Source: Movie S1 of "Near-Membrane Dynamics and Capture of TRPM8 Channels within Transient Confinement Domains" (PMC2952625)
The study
The authors express the cold and menthol receptor TRPM8, an ion channel, tagged with EGFP in cultured cells. They film it close to the plasma membrane by TIRF microscopy and use single-particle tracking to study how the channel behaves there.

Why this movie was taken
It is part of the basic description of TRPM8 in unstimulated cells, here HEK-293T cells transfected to a low level; no menthol or drug is mentioned for this movie. The only marker is TRPM8-EGFP. The palette is inverted, so darker means more fluorescence. TIRF lights only a layer about 170 nm deep next to the coverslip, and a given object looks darker the closer it is to the glass. Single panel, imaged at 20 °C. The caption gives 20 s in total; the file has 100 frames, so about 0.2 s per frame, although the methods state 100 ms intervals, so the exact frame interval is unsure. Printed scale bar 5 µm.

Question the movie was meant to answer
How is TRPM8-EGFP distributed near the plasma membrane of a resting cell, and does its position or brightness change over seconds?

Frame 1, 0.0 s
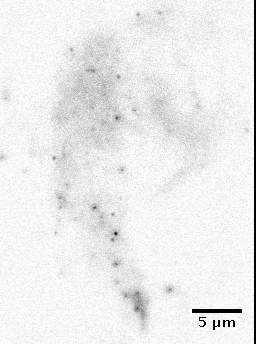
TRPM8 is a tetrameric cation channel that opens in response to cold or menthol and lets sodium and calcium into the cell. Like other membrane proteins, it is made in the ER, carried to the surface in vesicles, and can be retrieved by endocytosis. How much of it sits in or just beneath the membrane therefore helps set cold sensitivity. This HEK-293T cell makes few TRPM8-EGFP channels, so separate carriers or clusters can be followed. The recording asks whether they stay put, roam, or approach and leave the membrane. No agonist is mentioned, but 20 °C is cool enough to activate some TRPM8 in other work, so "resting" may not mean fully closed.

At the start, TRPM8 is unevenly distributed along the cell's underside. Scattered puncta of very different brightness stand out from a faint diffuse pool in the broad upper regions, and signal concentrates in the tapered lower end. The diffuse pool may be dispersed surface channels or ER close to the membrane; the puncta are probably vesicles or channel clusters. The darkest punctum, partway along the narrow part, could hold more channels or lie closer to the glass. Pale areas probably mark membrane lifted from the coverslip or places without cell. One frame cannot show which puncta are mobile.

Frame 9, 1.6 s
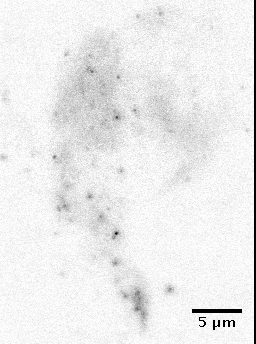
TRPM8 splits into mobile and nearly stationary structures within 1.6 s, so at least some puncta are probably vesicles under transport rather than channels fixed in the membrane. The punctum at the start of the narrow part travels about 1.2 µm toward the broad upper region along a fairly straight path, at roughly 1 µm/s at first, then slower, with its brightness fluctuating but not clearly falling. A small neighbour shifts the same way as it fades to about half, and one near the upper left edge moves about 0.7 µm in a different direction. Persistent motion at this speed suggests a motor on microtubules. No cytoskeleton is labelled here, but in other HEK293 cells depolymerizing microtubules almost completely stopped TRPM8 puncta, while disrupting actin did not slow them (PMC4742910). The neighbour's fading could mean a carrier moving deeper; the cell's total signal holds, so bleaching is unlikely.

A punctum on the left margin goes out about half a micrometre and returns, as if tethered or reversing. The darkest punctum and several others barely move, which argues against whole-cell drift. The diffuse pool is essentially unchanged.

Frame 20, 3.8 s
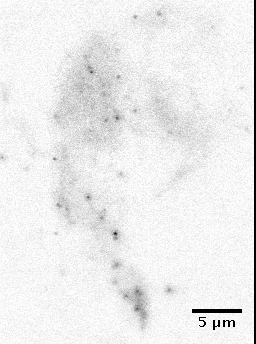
TRPM8 structures now change mainly in brightness rather than in position, which fits carriers bobbing toward and away from the membrane. The punctum on the left margin stays within about 0.3 µm, yet TRPM8-EGFP there darkens sharply at 2.0 s, fades below its starting level by 2.8 s, then partly recovers. Bleaching cannot reverse like this. If the TIRF layer is about 170 nm deep, a shift of only about 100 nm in depth would roughly halve the signal. No spreading halo appears as it dims, so nothing indicates fusion, though a small one could be missed.

In the upper region, a punctum emerges in place between about 3.0 and 3.8 s, roughly 1 µm from a steady bright one, probably by approaching from deeper. The mover near the upper left edge is lost soon after 1.6 s, probably leaving the lit layer. The darkest punctum and its close companion stay together almost in place, and the diffuse pool holds steady.

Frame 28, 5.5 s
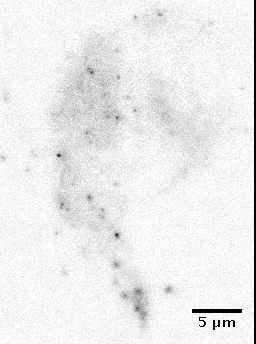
TRPM8 carriers now show sideways travel combined with changes in brightness, so confinement near the membrane can be temporary. The left-margin punctum, which had been nearly confined since 1.6 s, moves about 0.5 µm inward along the cell edge. Its TRPM8-EGFP signal rises unevenly, with dips at 4.6 and 5.3 s, until it rivals the darkest punctum. The most likely reason is that the same carrier moves closer to the glass, as gaining that many channels so quickly is less plausible. It stays compact, giving no sign of fusion.

Another punctum, beneath the pale central area, runs about 1 µm toward the narrow part at roughly 0.6 µm/s, fading as it goes. Motor transport with a slight descent could explain this, though no motor or track is labelled.

In the lower part of the broad region, a punctum becomes distinct by 4.8 s, while the one that emerged earlier beside the steady punctum flickers and drifts about 0.4 µm without a lasting change in brightness. The darkest punctum's companion becomes intermittently unresolvable, which need not mean merging. The diffuse pool is unchanged.

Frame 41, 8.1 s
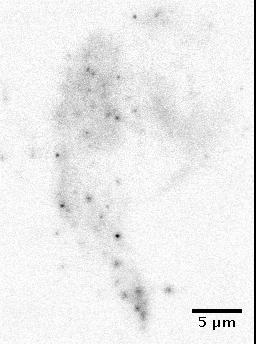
TRPM8 carriers keep changing their distance from the membrane independently. The left-margin punctum peaks at about 5.9 to 6.3 s, briefly matching or exceeding the darkest punctum, then bobs: it falls to about half by 6.7 s, recovers most of its signal from 7.1 to 7.9 s and weakens again at 8.1 s, while shifting only about 0.3 µm. With no visible halo spreading from it, the likeliest reading is a carrier moving up and down near the glass, not one delivering its channels. Recovery after the first dip rules out bleaching as the main cause.

Over the same seconds, a punctum farther down that cell edge intensifies almost in place, and one at the top of the cell darkens as its neighbour fades. These opposite changes argue against a focus shift or uniform bleaching.

Sideways motion is modest. Of two faint puncta above the darkest one, one moves about 0.6 µm by 6.9 s and then halts, while the other barely moves. Stop-and-go motion fits brief motor runs or loose tethering. Two puncta in the upper region, already distinct since about 2 s, drift a little farther apart. The darkest punctum and the diffuse pool of the broad region hold steady.

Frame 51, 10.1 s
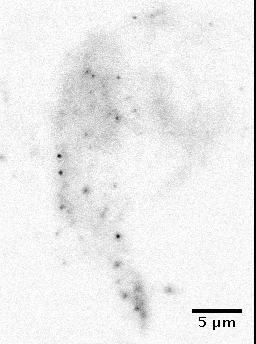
TRPM8 carriers return to the membrane repeatedly, and a bright structure can rise into the lit layer within a fraction of a second while it runs. The left-margin punctum regains its TRPM8-EGFP signal from 8.5 s and again rivals the darkest punctum by 9.5 to 9.7 s, so the weakening at 8.1 s was only temporary. This recovery suggests a carrier held close to the membrane.

A second carrier joins it along the same edge. A faint, broad trace lies about 2.3 µm farther down at 9.7 s and about 2 µm at 9.9 s, and by 10.1 s it is a compact, bright punctum 1.7 µm away, having tripled its signal in about 0.2 s. It therefore approaches its neighbour from the tapered side at roughly 1.2 µm/s while rising toward the glass. Splitting from that neighbour would require the opposite motion and does not fit. Meanwhile, the next punctum down that edge weakens in place.

Farther inside, a broader punctum moves about 0.8 µm toward the upper region, faster at first, while a faint neighbour moves the opposite way. The darkest punctum stays put, so the cell is not drifting.

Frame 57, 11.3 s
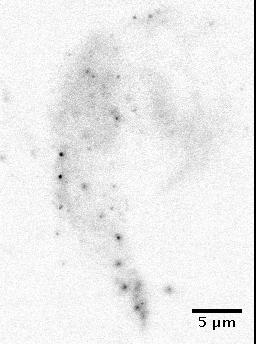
TRPM8 carriers can reverse direction while staying close to the membrane. The lower of the two bright left-margin puncta moves about 0.4 µm toward its neighbour by 10.5 s, continuing its approach, pauses, then runs back about 0.8 µm, reaching roughly 1.6 µm/s in the last 0.4 s. Its TRPM8-EGFP signal strengthens until it exceeds the formerly darkest punctum, probably because the carrier settles nearer the glass. Such reversals fit opposing motors, a switch of track, or recoil from a tether, none of which is labelled. The pair stays separate, so nothing suggests fusion between them.

Near the tapered end, another carrier moves about 0.9 µm toward the broad region at roughly 0.7 µm/s, brightening as it goes. Farther inside, an elongated structure resolves into two puncta about 1.3 µm apart. These are probably the two faint carriers that lay separately above the steady punctum at about 8 to 9.7 s and had briefly come too close to resolve, so fission is not needed. The nearly stationary punctum in the narrow part and the unchanged diffuse pool of the broad region show that these carriers move independently of the cell.

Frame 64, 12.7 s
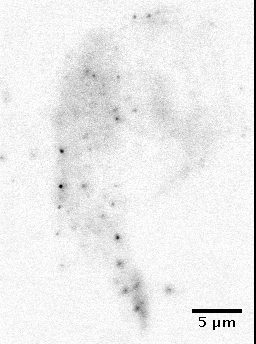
A TRPM8 carrier finishes a directed run along the cell edge and then stops beside the membrane without leaving it. The lower left-margin punctum continues its reversed run for about 1 µm toward the tapered end, slowing from roughly 1.8 to 1 µm/s by 12.1 s, then stays put for the remaining 0.6 s. This run-then-halt pattern fits motor transport ending in detachment, an obstacle or tethering, though neither motor nor anchor is labelled. TRPM8-EGFP stays compact and bright after the stop, so arrival near the membrane has not led to visible fusion or to withdrawal.

Its upper neighbour dips slightly toward it, then from about 12 s moves roughly 0.4 µm the other way, widening their gap from about 2.2 to 3.5 µm. The two therefore move independently. Near the tapered end, another punctum shifts about 0.4 µm toward the tip and fades, probably moving deeper. The steady punctum in the narrow part and the diffuse pool barely change.

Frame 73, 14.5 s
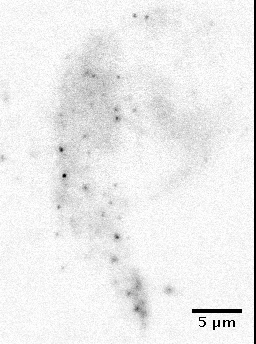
The halt at the cell edge was temporary: the TRPM8 carrier that stopped near 12.1 s stays put until about 13.3 s, then reverses again. It steps about 0.3 µm back toward its upper neighbour by 13.7 s, pauses, then moves faster to cover about 0.5 µm in the last 0.4 s (roughly 1.3 µm/s). Resuming along nearly the same line argues against permanent anchoring and suggests one track, probably a microtubule, with opposing motors taking turns; elastic recoil would more likely start fast and slow down. TRPM8-EGFP stays compact and bright, so the carrier remains near the membrane without visible fusion. Its upper neighbour dims around 13.3 to 13.7 s and partly recovers almost in place, so most of the narrowing of their gap, from about 3.5 to 2.7 µm, comes from the lower carrier.

Below the steady punctum in the narrow part, another carrier, long nearly still, jumps about 0.6 µm toward the broad region after 14.1 s. Close neighbours do not follow, so it probably engaged a motor or slipped a tether. The diffuse pool holds steady in the broad upper region, but along the lower left margin it has fallen by about a third since 9 s. Because the loss is local, bleaching does not explain it; membrane or ER there is probably lifting from the glass.

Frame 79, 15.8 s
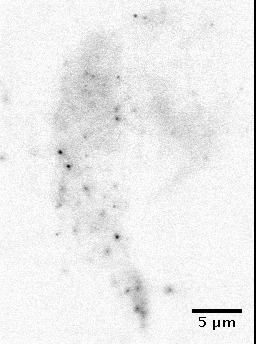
Two TRPM8 carriers now make sustained runs rather than short hops, which favours motor transport over elastic recoil. The lower left-margin carrier stays nearly still until 14.7 s, then covers about 1 µm toward its upper neighbour and slightly inward, at a fairly even 0.8 to 1.1 µm/s. Its TRPM8-EGFP signal dips around 14.9 s and recovers, so it probably rides up and down slightly as it travels. The upper carrier also dims and recovers, and moves about 0.4 µm toward it after 15.4 s. Their gap shrinks from about 2.6 to 1.6 µm; they may share a track, but they remain separate and nothing shows fusion.

In the narrow part, the carrier that jumped after 14.1 s keeps going, moving another 1.1 µm or so toward the broad region at about 0.8 µm/s and fading, but it is still short of the stationary punctum at 15.8 s. Continued travel makes mere slipping of a tether less likely. The stationary punctum itself dims by about a fifth and looks elongated until about 15.4 s, then recovers, so it may hold two close structures. At the top of the cell, one of a pair fades while closing slowly on its steady partner, their gap having shrunk from about 2.5 µm at 5.5 s to 1 µm. The diffuse pool holds steady in the broad region.

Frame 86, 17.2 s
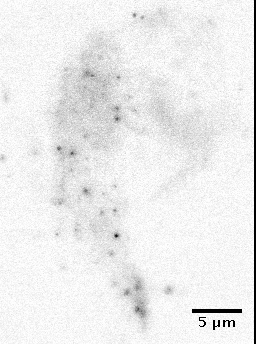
The lower of the two left-margin TRPM8 carriers makes another motor-like run, but leaves the straight path toward its neighbour and curves inward. It creeps until about 16.2 s, covers about 1.1 µm in the next 0.8 s (roughly 1.4 µm/s), then nearly stops beside its neighbour. The neighbour moves only about 0.4 µm, and their gap stays near 1.5 µm, so they neither meet nor fuse. The detour weakens my suggestion that they share a track; a branching path, a switch between microtubules or a bent one would fit better.

TRPM8-EGFP dims in both carriers, mainly after 16.2 s, while the nearly stationary punctum in the narrow part stays dark. Both are therefore probably withdrawing from the glass; no halo suggests release into the membrane, and uniform bleaching would not spare that punctum.

The carrier that ran through the narrow part stops short of that punctum by about 16.2 s, fades further and by 17.2 s has started back toward the tapered end. Above the punctum, another carrier shifts about 0.4 µm toward that end. The diffuse pool is unchanged in the broad region, but along the lower left margin it has kept falling, to about half its level at 9 s.

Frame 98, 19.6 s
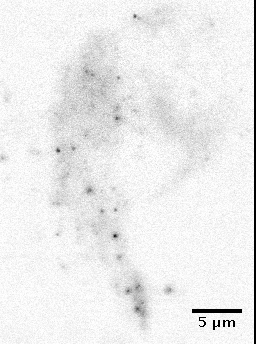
The two left-margin TRPM8 carriers now change depth in opposite directions. The upper darkens sharply by 18.0 s and, apart from a brief dip near 18.6 s, rivals the steady punctum in the narrow part until about 19.2 s, while its neighbour fades and stays faint. My reading that both were withdrawing therefore holds only for the neighbour. They approach to about 1.2 µm at 17.6 s, then separate to 1.6 µm. Transfer of channels cannot be excluded, but they never visibly touch, so independent shifts in depth are likelier.

Below the steady punctum, the carrier that had run toward the broad region retraces nearly the same path toward the tapered end, covering about 1 µm in 0.8 s and brightening again before it stops and later fades a little. Like the left-margin reversals, this fits opposing motors on one track, though none is labelled. The broad punctum farther inside creeps only about 0.4 µm.

The diffuse TRPM8 pool barely changes in the broad region, but along the lower left margin less than half of it remains compared with 9 s. Over about 20 s, then, this cell's near-membrane distribution stays stable overall, with one local loss, while individual carriers run, pause and bob, with no clear fusion visible.

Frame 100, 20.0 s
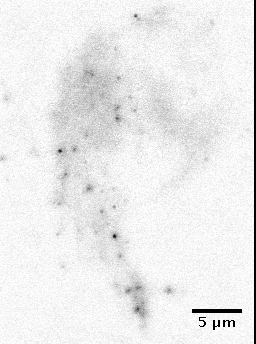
TRPM8 carriers are still shifting in depth and position as the recording ends, with no new behaviour in these last 0.4 s. The upper left-margin carrier, which had weakened slightly by 19.6 s, darkens again by 19.8 s and stays dark, moving only about 0.2 µm. It has probably settled back toward the glass. Its faint neighbour stays about 1.5 µm away, so they end as separate structures.

About 2.5 µm farther down that edge, a trace that is barely visible at 19.6 and 19.8 s becomes a distinct punctum at 20.0 s, about twice as strong and almost in place. It is probably rising from deeper, though its later course is not recorded. Above the steady punctum in the narrow part, a small carrier shifts about 0.3 µm toward the broad region, while that punctum stays in place.

The diffuse TRPM8 pool is unchanged over this interval. The movie therefore supports a largely stable distribution, apart from the local loss along the lower left margin, with individually mobile carriers, but without a membrane or vesicle marker it cannot show which channels are actually in the surface membrane.

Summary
TRPM8, a cold- and menthol-gated cation channel, must be carried to and from the cell surface, so its supply near the membrane can affect cold sensitivity. In this cell, a faint diffuse pool of TRPM8-EGFP, probably surface channels, membrane-close ER or both, stays within about 5% in the broad upper region over 20 s, but falls to about half along the lower left margin after 9 s. Against it, puncta that are probably vesicular carriers behave individually. Some hardly move, including one in the narrow part and one in the upper region. Others run at about 0.6 to 1.8 µm/s, as by 1.6 s and from 9.7 to 18.2 s, probably driven by motors. A left-margin carrier brightens by 2.0 s, fades by 2.8 s, peaks near 6 s, dips at 6.7 and 8.1 s and recovers by 9.7 s, probably by changing depth. A second carrier runs in from farther down that edge by 10.1 s, reverses repeatedly and is faint near the end. No clear fusion is seen, so the overall distribution persists while its carriers keep moving.

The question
The movie answers this partly. TRPM8-EGFP near the membrane is uneven: a diffuse pool, scattered puncta and a concentration at the tapered end, all present at both 0.0 and 20.0 s. Position and brightness do change within seconds, mainly in individual puncta. The left margin shows this best, with one bright punctum at 5.5 s, two at 11.3 and 15.8 s, and one strong again at 20.0 s. Nearby puncta change independently and the cell's total signal holds within about 5%, which argues against focus drift and bleaching. Depth is inferred from brightness alone, surface and internal channels cannot be separated, and this is one cell at 20 °C, cool enough that some channels may be open.

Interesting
First, carriers retrace their paths. The lower left-margin carrier runs, stops and reverses along nearly one line (9.7 to 14.5 s), then curves inward by 17.2 s, and a carrier in the narrow part runs about 1.7 µm toward the broad region (14.1 to 16 s), pauses and returns by 18.2 s. Opposing motors on microtubules could do this. In other HEK293 cells, nocodazole almost completely stopped TRPM8 puncta, which moved at about 0.6 µm/s on average (PMC4742910). I am fairly confident of motor transport, less so of two motors; labelled tubulin would test the track. The speeds would double if frames were 100 ms apart.

Second, carriers approach and withdraw repeatedly without a visible halo (2.0 to 9.7 s). They may visit or be loosely tethered rather than commit to delivery. Confidence is moderate, because small fusions could be missed. A pHluorin would help only if vesicles were first acidified, for example with acetate, because TRPM8 carriers are mostly not acidic; that approach showed many near-membrane TRPM8 puncta to be intracellular (PMC4742910). Imaging at two TIRF angles would check depth.

Third, nearly stationary puncta persist beside mobile ones, as in the narrow part. They could be docked carriers, endocytic sites or surface clusters. Their persistence is clear, their identity a guess; surface-only labelling with clathrin or caveolin markers would help distinguish them.

